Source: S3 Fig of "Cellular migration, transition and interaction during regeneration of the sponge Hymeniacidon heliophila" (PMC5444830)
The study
The authors let internal sponge tissue attach to glass coverslips placed inside a cut sponge for at least four days, then remove the coverslips to start regeneration. They study cell behaviour during about the first 20 h by time-lapse microscopy, electron microscopy and staining.

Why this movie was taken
It is part of the basic description of untreated cultures, in which fields of differing cell density were filmed. Living tissue lies on the coverslip in natural seawater at 18–20 °C. The culture contains flat epithelial cells on the glass (basopinacocytes), cells of mesenchymal form above them, and needle-like silica spicules. Single panel, greyscale transmitted light, no fluorescent marker apparent. Coloured dots and lines are overlays, apparently tracks of individual cells; the paper does not explain them. One image every 10 min; printed clock (h:min) from 00:00 to 11:40. Scale bar 50 µm.

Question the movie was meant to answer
How do cells in this field move, if at all, and does their arrangement change over time?

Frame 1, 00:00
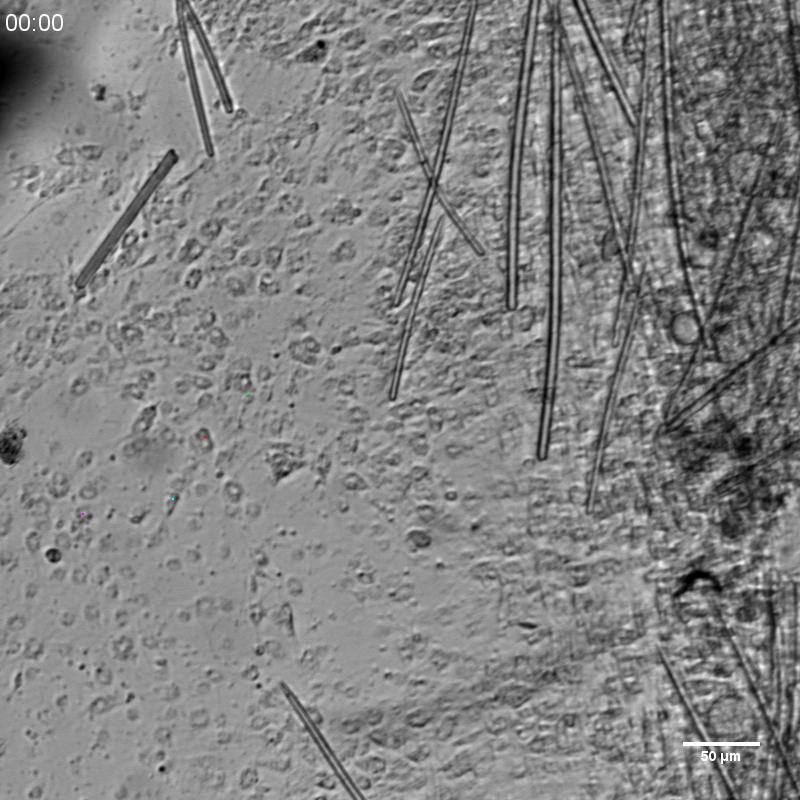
The sponge has spread a piece of its internal tissue over the glass as a density gradient, from thick, spicule-packed tissue to a thin sheet where single cells can be picked out. Basopinacocytes form the flat base of such tissue. They are so thin in transmitted light that their borders are hard to see, so some of the pale, granular, roughly 10 µm profiles in the sparse area may be their thicker, nucleated centres and others mesenchymal cells above them. A few of the cells there are angular or spindle-shaped with tapered ends, a form that suggests crawling, but a single image cannot show movement.

In intact sponges, mesenchymal cells of the mesohyl wander through a collagenous matrix, and silica spicules, many over 100 µm long here, stiffen it. Sponge tissue is known to remodel continually as its cells move and change role. In the thick region spicules lie among overlapping cells, many roughly parallel, and no canal or choanocyte chamber can be identified with confidence.

Removing the coverslip began regeneration, and the movie asks whether these cells migrate singly, move together or stay put, and whether the gradient itself changes. Four cells in the sparse area carry tracking marks, with no path yet.

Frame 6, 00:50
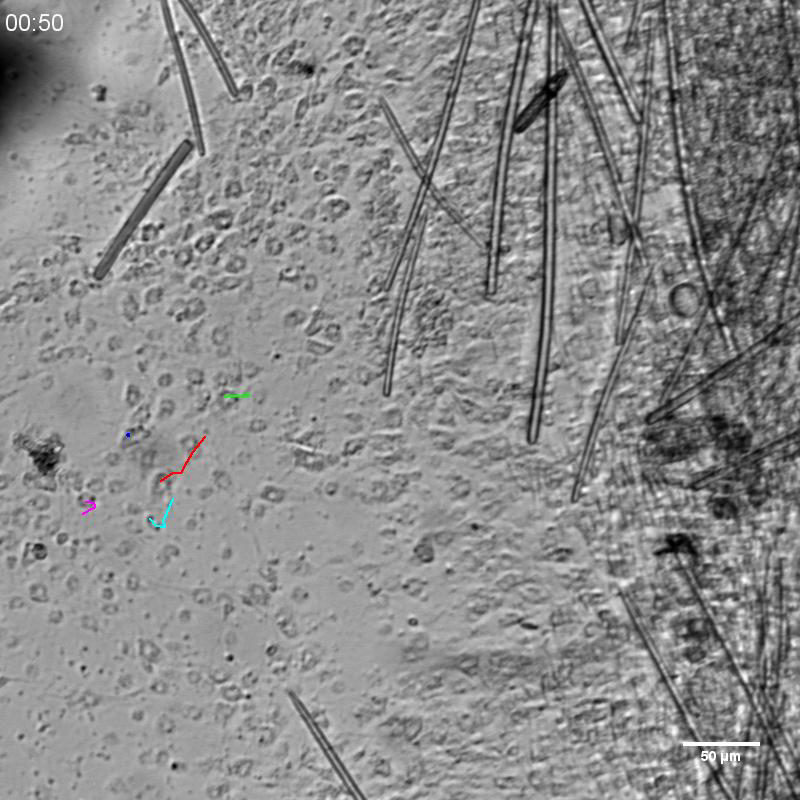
Single cells in the sparse tissue are crawling independently, each at its own speed. The fastest marked cell covers roughly 40 µm in 50 min, about 0.8 µm/min, moving away from the thick tissue. The tapered cell travels nearly 30 µm and then turns, which supports the earlier idea that its form reflects crawling. Another goes about 15 µm, one doubles back within about 10 µm, and a fifth, marked from 00:10, hardly moves. Such paths suggest that each cell steers itself, probably by actin-driven protrusion and adhesion, though no protrusions are resolved here.

The tissue also shifts its skeleton. One spicule at the edge of the thick region slides about 40 µm, partly along its length, while others move by about 10 µm in different directions, so stage drift cannot explain it. In freshwater sponges, specialised cells carry spicules; here, carrying cells or traction from the surrounding tissue could both be responsible. The overall density gradient persists.

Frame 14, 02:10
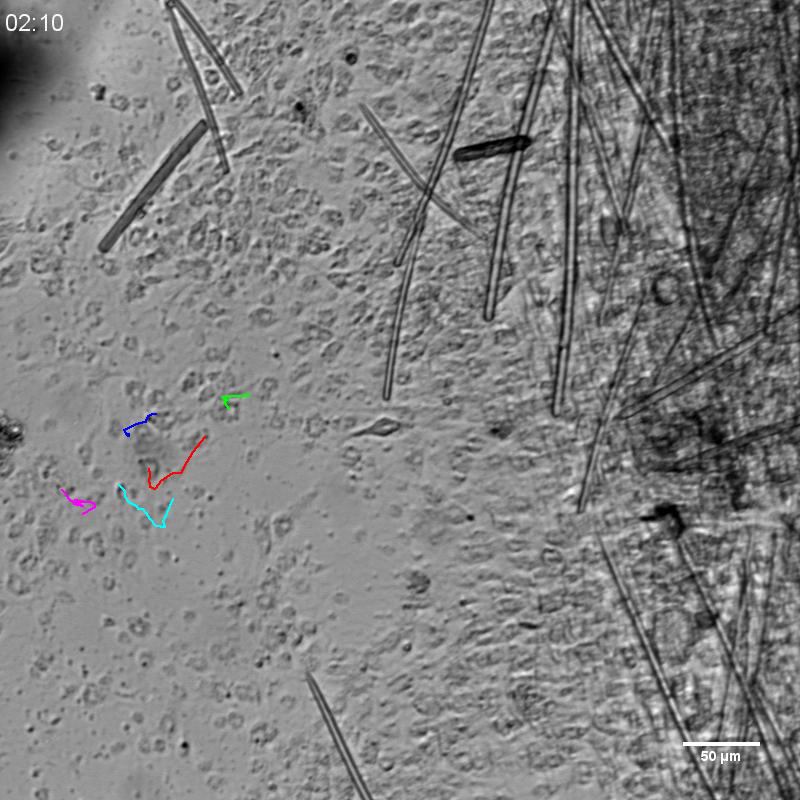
The marked cells keep crawling independently, but their motility proves to be intermittent. The cell that hardly moved earlier now travels about 24 µm, roughly toward the thick tissue, while the former fastest one slows to around 0.25 µm/min and turns sharply. Another covers nearly 30 µm in a different direction. This points to repeated pausing and repolarisation. Since the start, four of the five have ended roughly 12–35 µm farther from the thick tissue, so a weak outward bias is possible, though five cells cannot establish one. An unmarked spindle-shaped cell, tapered at both ends, crosses the thinner tissue toward the thick region at about 0.6 µm/min, as expected of a polarised mesenchymal cell.

The thick tissue itself spreads: its dense edge advances about 20 µm over the sparser sheet, and a ring-shaped profile inside it moves about 13 µm the same way. Meanwhile several spicules on the sparse side and at the margin shift by about 15–40 µm toward the thick tissue. Tissue traction could drive both, though carrying cells remain possible for the spicules. The short dark rods that jump between frames are probably gliding diatoms from the seawater, not sponge spicules.

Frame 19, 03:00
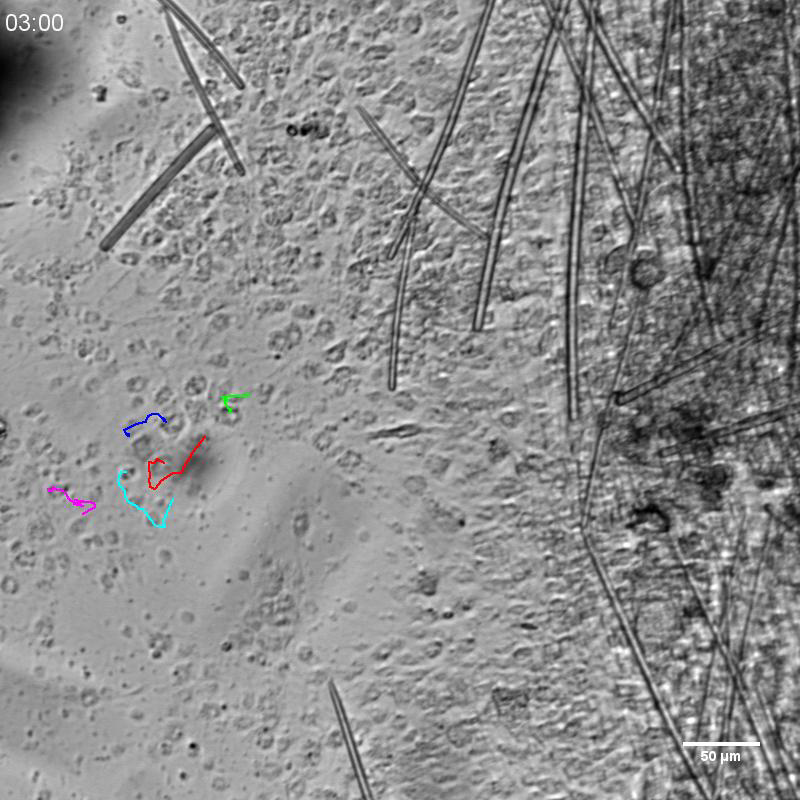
The marked cells are still moving singly, but all now make little headway. Four shift only about 5–10 µm net in 50 min, and the fifth barely moves. The former fastest cell curls back toward its own earlier path, and the others take different directions. Cells that turn often without a shared cue probably search locally and disperse little. The spindle-shaped cell also slows, to about 0.2 µm/min, yet becomes thinner while keeping its orientation, so it has probably stayed polarised and adherent rather than stopping for good.

Other cells begin to gather. In the sparse sheet, below the tracks, cells that lay scattered at first have drawn together into a loose clump roughly 45 µm across, the first sign that they attract or hold one another.

The tissue also seems to be drawing material together at the margin of the thick region. A lone spicule in the sparse sheet moves about 15 µm toward that margin, while rounded profiles inside it and some spicule ends shift 10–17 µm outward. Other spicules slide differently, so the pull is uneven. Rounded profiles of roughly 20–30 µm are the right size for choanocyte chambers, but no collar cells or flagella are resolved. The broad density gradient persists.

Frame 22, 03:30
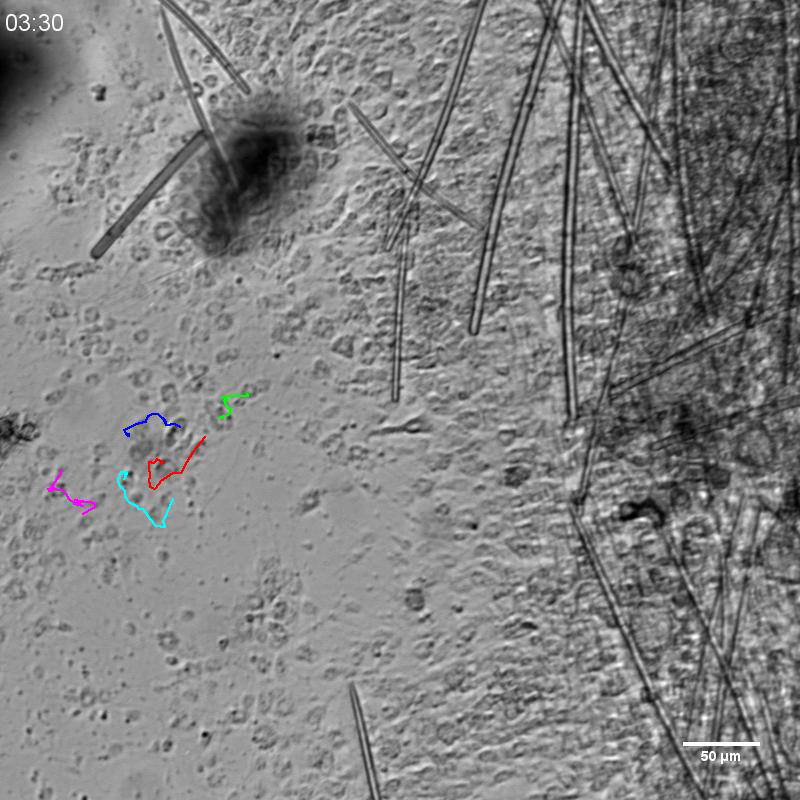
The tissue keeps converging on the margin of the thick region while its single cells merely pause and restart. The lone spicule in the sparse sheet slides about 13 µm toward that margin at a steady 0.4 µm/min. A rounded profile inside the thick tissue and the junction of two spicules each shift about 14–15 µm, the profile outward and the junction mainly along the margin. Cells near the margin look elongated across it, as expected if tension runs along that axis, although cells crawling in file would look similar.

Marked cells still follow no shared direction. The former fastest one has stalled, while another moves about 14 µm, mostly within the first 10 min. The spindle-shaped cell shifts its bulk toward the thick region but its narrow tail stays put, which supports persistent polarity with rear adhesion limiting its advance.

The dark mass over the sparse-side spicules appears within 10 min and is out of focus, so it is probably a fragment drifting above, not cells aggregating.

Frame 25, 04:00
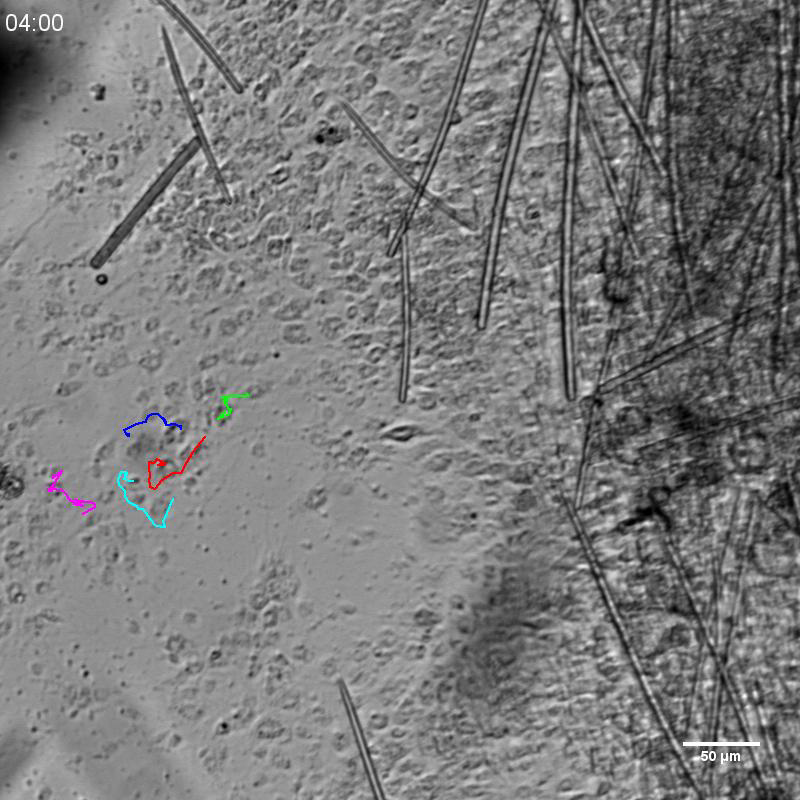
The skeleton keeps moving, but not as a simple pull toward the thick margin. The lone spicule in the sparse sheet swings its visible tip about 8 µm back from that margin, turning by nearly 10°. A long spicule at the margin slides about 12 µm along its length while a thin one on the sparse side slides a similar distance in the opposite sense. I would therefore soften the earlier idea of steady convergence: local traction, or cells carrying individual spicules, fits better, although no carriers are resolved. One rounded profile in the thick tissue still moves outward, by about 9 µm.

The marked cells nearly all stall, the most active advancing only about 5 µm. The spindle-shaped cell shortens from about 37 to 24 µm and thickens without advancing, so it has probably released its ends and paused, weakening the case for sustained polarity.

The dark mass moves hundreds of micrometres, exposing an intact cell layer beneath, which supports drifting debris.

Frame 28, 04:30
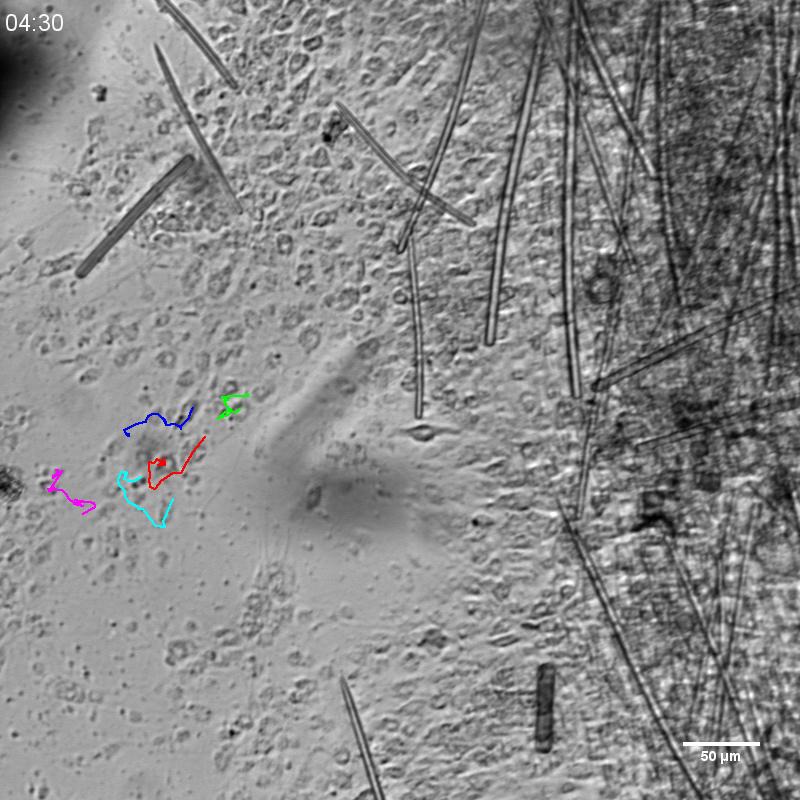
The spindle-shaped cell resumes crawling toward the thick tissue, in steps typical of mesenchymal migration. It first lengthens at both ends, then shifts its bulky centre forward, and finally draws its tail in, covering about 13 µm in 30 min. Because it resumes in its former direction, the shortening I took as weakened polarity was more likely one phase of an adhesion-and-release cycle, although its contacts with the glass cannot be seen.

Among the marked cells, one travels about 15 µm and another about 10 µm, both partly toward the thick tissue, while the rest move only a few micrometres. Intermittent movement therefore continues. The loose clump below the tracks is now compact, and fine parallel threads trail from its edge; these are probably retraction fibres or strands left as its cells drew together.

Two neighbouring spicules slide steadily in the same direction, by 12–15 µm and mainly along their length, while the long one beside them at the margin hardly moves. A patch of tissue may be carrying these two together, though separate carrier cells remain possible. On the sparse side, a thick spicule shifts about 11 µm away from the margin, again arguing against one common pull.

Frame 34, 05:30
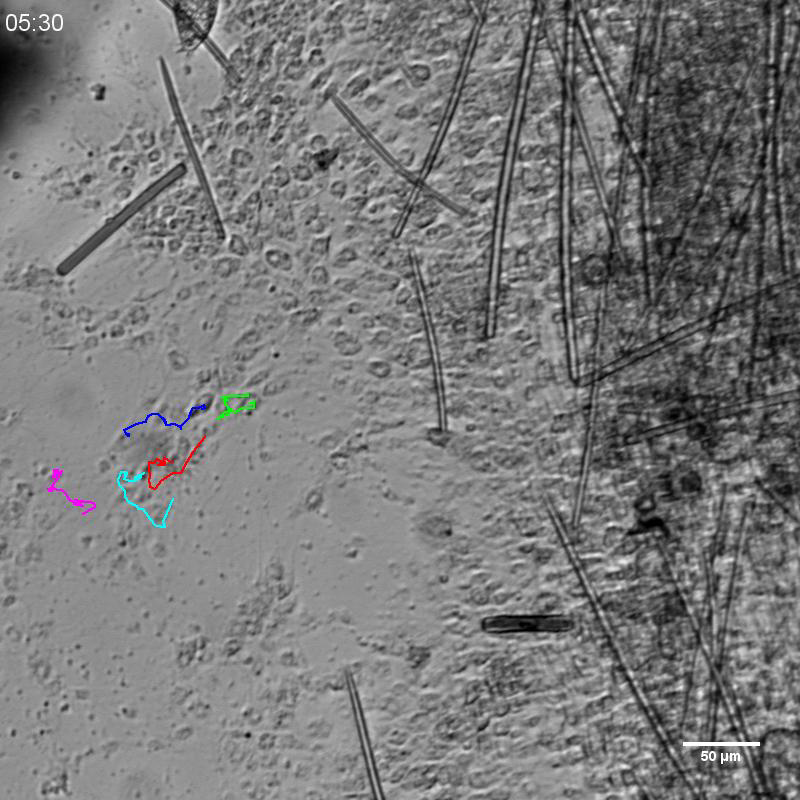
The spindle-shaped cell meets a spicule. It advances about 10 µm toward the thick tissue, mostly before 05:10, while the thin spicule beside it slides toward it and swings its tip about 17 µm sideways. From about 05:00 cell and tip are in contact, and both stop, with the cell shorter, less tapered and lying across the tip. The cell has therefore probably attached to the spicule, although the same tissue could have drawn both along.

The sparse sheet is starting to clear. Between the tracks and the cluster around the sparse-side spicules, a belt that was filled with rounded cells at 04:30 is about one-eighth bare by 05:30, because its cells are moving toward the cluster or toward the tracks. Marked cells still advance only a little: one covers about 9 µm, another loops back tightly, and the others move a few micrometres.

The thick tissue keeps spreading, its dense edge advancing about 15 µm over the sparser sheet. Several marginal spicules and the ring-shaped profile shift 5–13 µm one way along the margin, while the thin spicule slides the opposite way. Two spicules on the sparse side turn by 6–8°, which suggests uneven traction.

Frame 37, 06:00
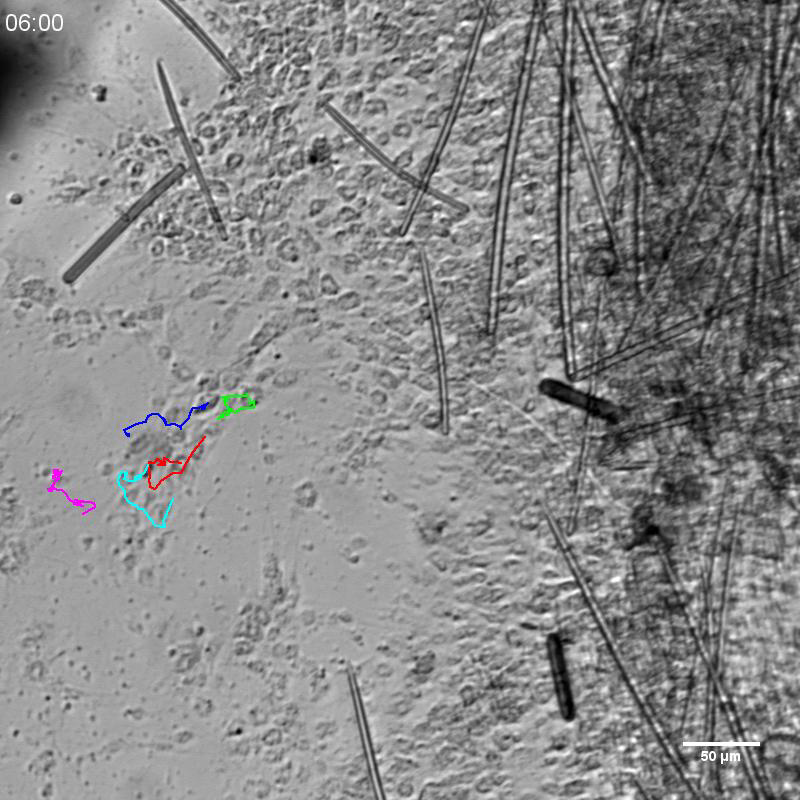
The spindle-shaped cell stays on its spicule. After lying across the tip it shifts to one side of the shaft just behind it and rounds up, still in contact at 06:00. Its continued contact in a new position favours adhesion to the spicule over a chance meeting. The spicule meanwhile pivots: its far end swings several micrometres toward the thick region while the tip beside the cell moves only about 3 µm, so that end is probably held, perhaps by this cell. A spicule on the sparse side turns by about 5°, while the ring-shaped profile and a thin spicule at the margin shift about 5 µm in opposite directions, again suggesting uneven traction.

Marked cells advance at most about 5–6 µm. Beside them, elongated cells now form a line running from the tracks toward the denser tissue, possibly crawling in file or strung along a strand under tension. The belt between this line and the sparse-side cluster keeps emptying, so cells are concentrating on either side of it.

The dark, roughly 60 µm rods turn and travel tens of micrometres within 10 min, independently of the tissue, which supports diatoms.

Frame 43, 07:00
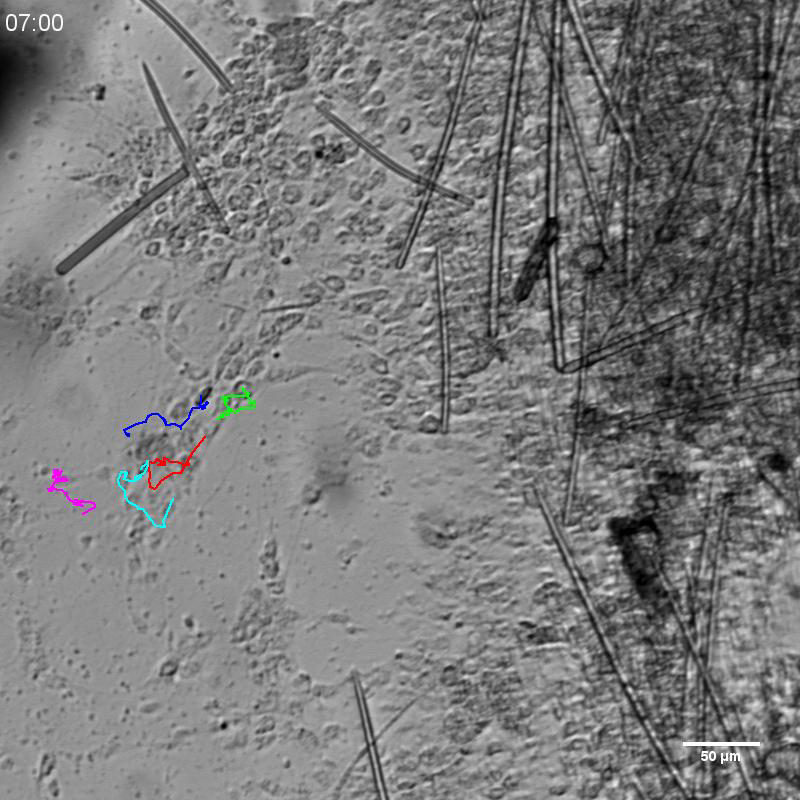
The thick tissue is still spreading outward, carrying parts of the skeleton in local groups. Its dense edge advances about 10 µm over the sparser sheet, and the ring-shaped profile and nearby spicule junction shift about 5–8 µm the same way. A long spicule in the lower part of the margin moves about 13 µm outward, and another slides about 20 µm lengthwise, mainly along the margin. The thin spicule keeps pivoting: one end moves about 10 µm toward the thick region, while the other, with the rounded spindle cell still attached, stays put, which rules out stage drift and supports anchoring there. Two sparse-side spicules turn by about 6°, as uneven cell traction could do, though carrier cells remain possible.

The marked cells advance only about 5–7 µm in an hour. Since 03:30, however, all five have ended some 6–19 µm nearer the thick tissue, the reverse of the earlier outward drift of most of them, so their movement may no longer be undirected. The line of elongated cells beside them persists and now looks fuller. It may be a path shared by crawling cells or a strand under tension.

The dark rods pair side by side and separate within minutes, and a granular oval body, probably another protist, passes through; neither is sponge behaviour.

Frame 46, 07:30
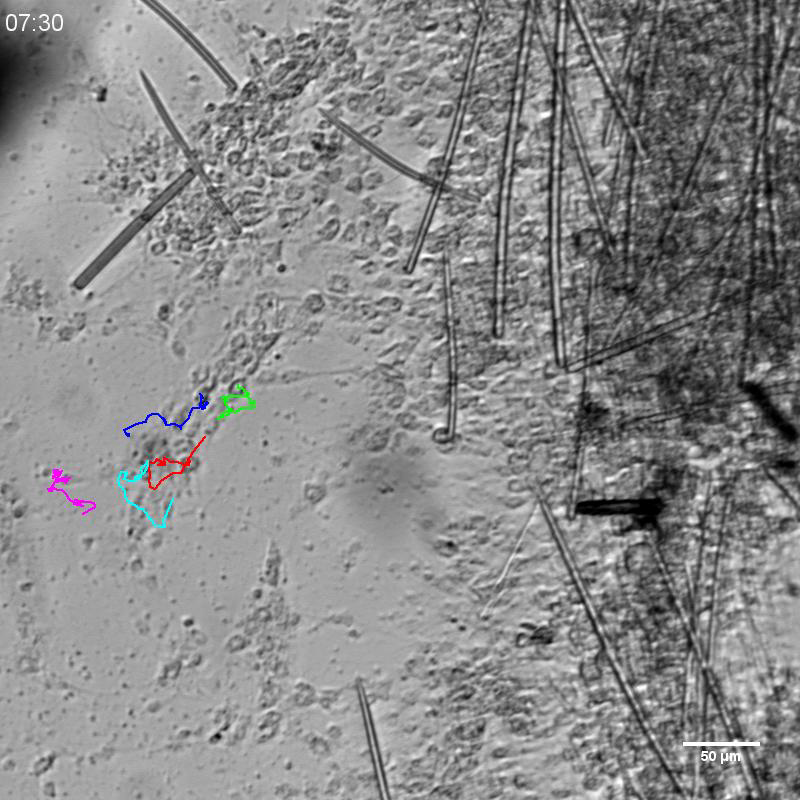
The cell cluster on the sparse side is probably pulling on the skeleton embedded in it. The thick spicule pivots by several degrees: its free end swings roughly 13–16 µm, while its inner end among the cells moves only about 3–4 µm. This suggests that the cells hold that end and turn the spicule through uneven traction. They also look more crowded there, though a focus change may contribute.

At the thick margin, the outward spread has not been sustained: the dense edge and the spicule junction hardly move, and two thinner spicules creep about 5–6 µm toward the thick tissue. The spindle cell remains attached to one of these and has now rounded up fully, to about 10 µm, at its tip. A crawling cell has thus become a rounded one held on the spicule, which fits anchoring or carrying, although loss of grip on the glass would also round it.

The marked cells nearly all stay put, and the line of cells beside them persists, so it is a fairly stable arrangement, although individual cells may still move along it.

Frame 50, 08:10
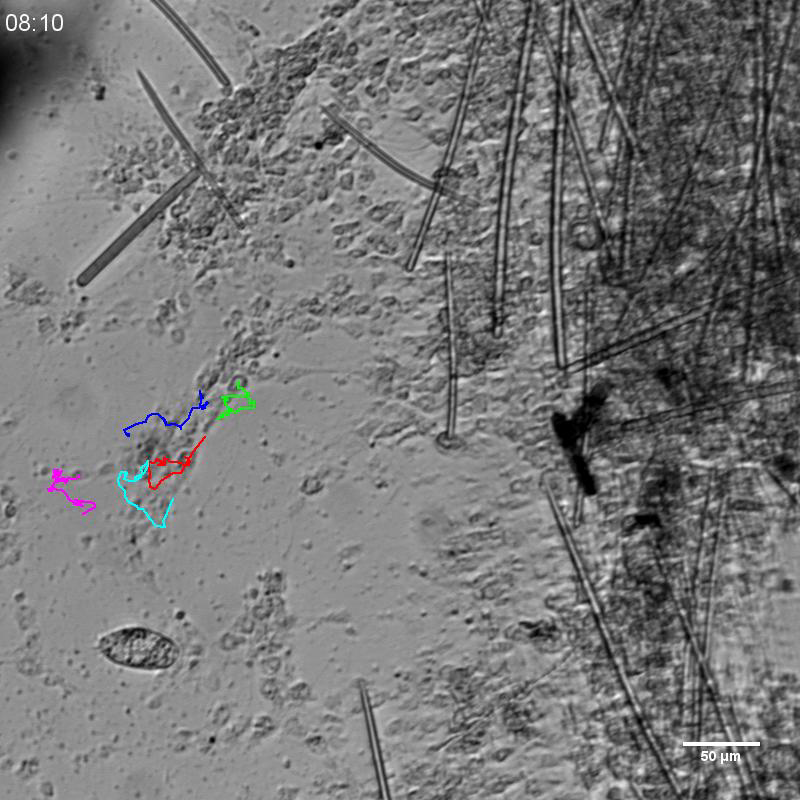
The sponge's cells are rearranging locally while its skeleton slows. Beside the curved spicule next to the sparse-side cluster, rounded cells thin out and leave a smooth patch about 40 µm across, crossed by faint curved lines, while the adjacent cluster looks more compact. The thinning had begun by 07:40, before a drifting mass crossed the neighbouring cluster at 07:50, so that mass did not start it. Cells have probably crawled into the cluster, exposing the flat basopinacocyte layer, although the layer itself is not resolved.

The spindle cell at the thin spicule's tip spreads again: it now spans the tip as a flattened disc, with a faint thin skirt around it at 07:50–08:00, which suggests a living cell that can spread on glass and spicule together. The thick sparse-side spicule slides only about 4 µm inward, and its neighbour turns by about 5°.

One marked cell advances about 5–7 µm; the rest barely move. The line of cells beside them persists and meets a loose row leading toward the thick tissue, while the belt above them is now about 30% bare.

